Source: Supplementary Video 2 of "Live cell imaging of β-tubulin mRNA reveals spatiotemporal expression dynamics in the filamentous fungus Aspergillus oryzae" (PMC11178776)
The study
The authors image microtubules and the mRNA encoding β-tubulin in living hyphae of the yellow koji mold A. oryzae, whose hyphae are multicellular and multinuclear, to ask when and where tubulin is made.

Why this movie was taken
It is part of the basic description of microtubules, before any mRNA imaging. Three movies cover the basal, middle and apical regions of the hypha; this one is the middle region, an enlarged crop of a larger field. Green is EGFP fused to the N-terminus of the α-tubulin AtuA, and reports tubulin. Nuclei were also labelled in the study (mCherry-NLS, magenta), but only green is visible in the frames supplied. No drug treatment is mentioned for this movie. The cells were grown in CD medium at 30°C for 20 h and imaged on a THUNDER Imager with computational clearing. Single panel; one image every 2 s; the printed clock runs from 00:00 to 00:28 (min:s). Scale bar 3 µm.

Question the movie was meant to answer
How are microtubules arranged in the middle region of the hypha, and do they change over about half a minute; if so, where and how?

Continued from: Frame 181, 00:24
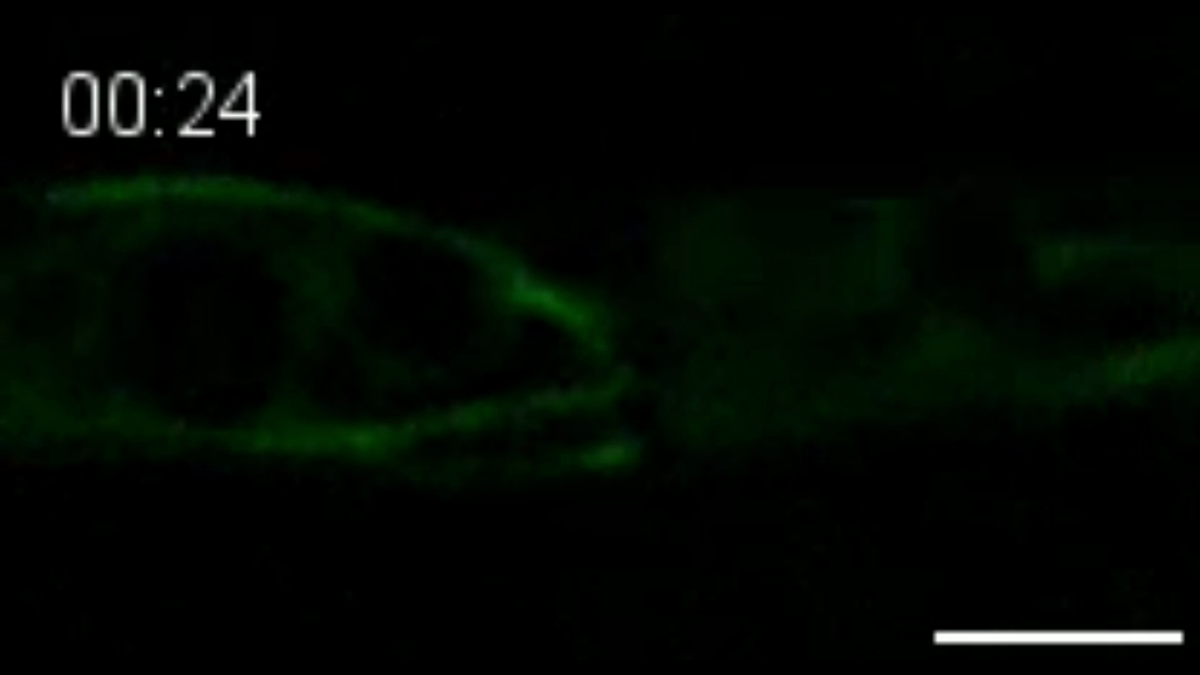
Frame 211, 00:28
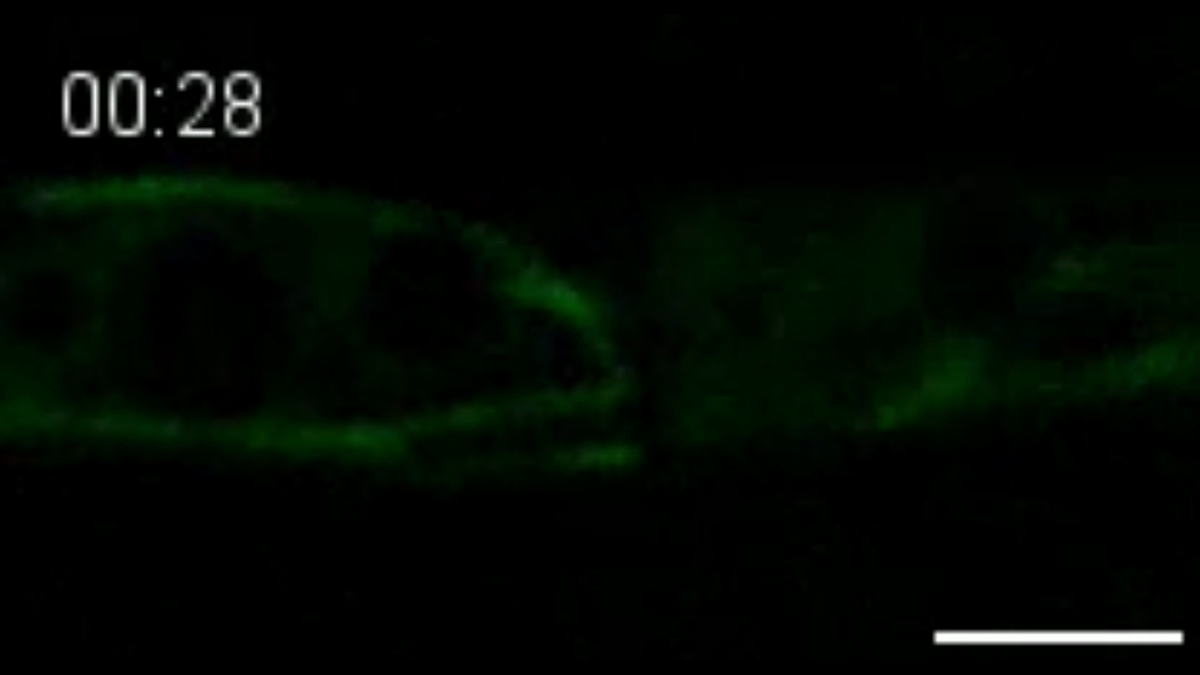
The edge microtubule stays at the cross-wall for another 4 s, so contact with the septum does not immediately trigger shrinkage. This weakens my earlier suggestion that wall contact caused catastrophe in the cortical filament beyond the septum. The straight microtubule also keeps its septal contact throughout the movie.

The curved microtubule's far end creeps about 0.3 µm farther along the cortex, near 4 µm/min, so its growth has slowed, perhaps under the load that bends it. Its septal part bows more and its bright stretch broadens, as if bundled filaments were partly separating, though its septal end holds.

Beyond the septum, an oblique segment about 1.5 µm long emerges from haze within the last 2 s, while a filament deeper in that compartment blurs. Polymerisation at over 40 µm/min is unlikely, and the tubulin-free bodies shift or sharpen too, so movement through the focal plane is the better explanation.

Over 28 s, this mainly longitudinal array keeps some septal contacts while individual filaments bend, extend and disappear.

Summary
Microtubules in this fungus are tracks for nuclei and vesicles, and EGFP-AtuA shows them as filaments over a haze that probably includes unassembled tubulin. Here they run mostly lengthwise in two compartments separated by a septum, and no spindle is evident. In one compartment, a curved and a straight microtubule keep their ends near the middle of the septum from 00:00 to 00:28 while their shafts bend and straighten. The curved one's far end extends about 3 µm along the cortex from about 00:06 to 00:22, near 12 µm/min with brief slowing as it bows, then slows to about 5 µm/min or less. An edge filament retreats between 00:08 and 00:12, is back at the septum by 00:22 and stays there.

Beyond the septum, a cortical filament advances about 2.9 µm by 00:10 and a faint trace reaches the wall near 00:12, while a deeper neighbour disappears. The cortical filament then withdraws and is lost by 00:22. Dynamic instability probably explains much of this, but sliding and movement through the focal plane also contribute.

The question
The microtubules form a sparse, mainly longitudinal array, partly along the cortex, with several ends at the septum and none visibly crossing it (00:00, 00:28). They do change within half a minute. Free ends move along the cortex and near the septum, shafts bend beside the tubulin-free bodies, and two septal contacts persist. The cortical advance shows at 00:00–00:10, its loss at 00:14–00:22, and the curved filament's extension at 00:06–00:22.

The movie answers where and whether clearly for this region, but how only partly. Marks along the curved filament stay put from 00:14 to 00:20 as its end advances, favouring growth there; marks on the cortical filament shift with its tip at 00:06–00:08, suggesting some sliding. With one focal plane, 2 s intervals and no plus-end marker, growth, sliding and defocus cannot always be separated. This single septal region may not represent the whole middle hypha.

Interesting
1. The curved microtubule stays at the septum while its opposite end extends for about 16 s. The septum may therefore nucleate or anchor minus ends, as the organising centre at septal pores is thought to do in *A. nidulans* (PMC10823093). Moderately sure. Test by imaging an EB1-type plus-end marker with γ-tubulin, and by following regrowth after washing out a depolymerising drug.

2. Lasting septal contacts occur in only one compartment; beyond the septum, the cortical filament is lost soon after arriving, and a spot where the septum meets the cortex fades by 00:24. The two septal faces may differ in anchoring or in regulators of catastrophe. Low confidence, because one plane and one septum could mislead, and the spot's side is unclear. Test with fast z-stacks of many septa, scored by side relative to the hyphal tip.

3. The septum-attached filaments bow and straighten reversibly within seconds, and a short segment apparently joins the curved one around 00:18. Motors, cytoplasmic flow or growth against a fixed end could load them, and crosslinkers could bundle them; at 00:10–00:12 the curved filament bows as its far end stalls, which fits growth under compression. Bending is clear; its cause and the bundling are uncertain. Test with kinesin or dynein mutants, labelled vacuoles and nuclei, and a bundling-protein marker.

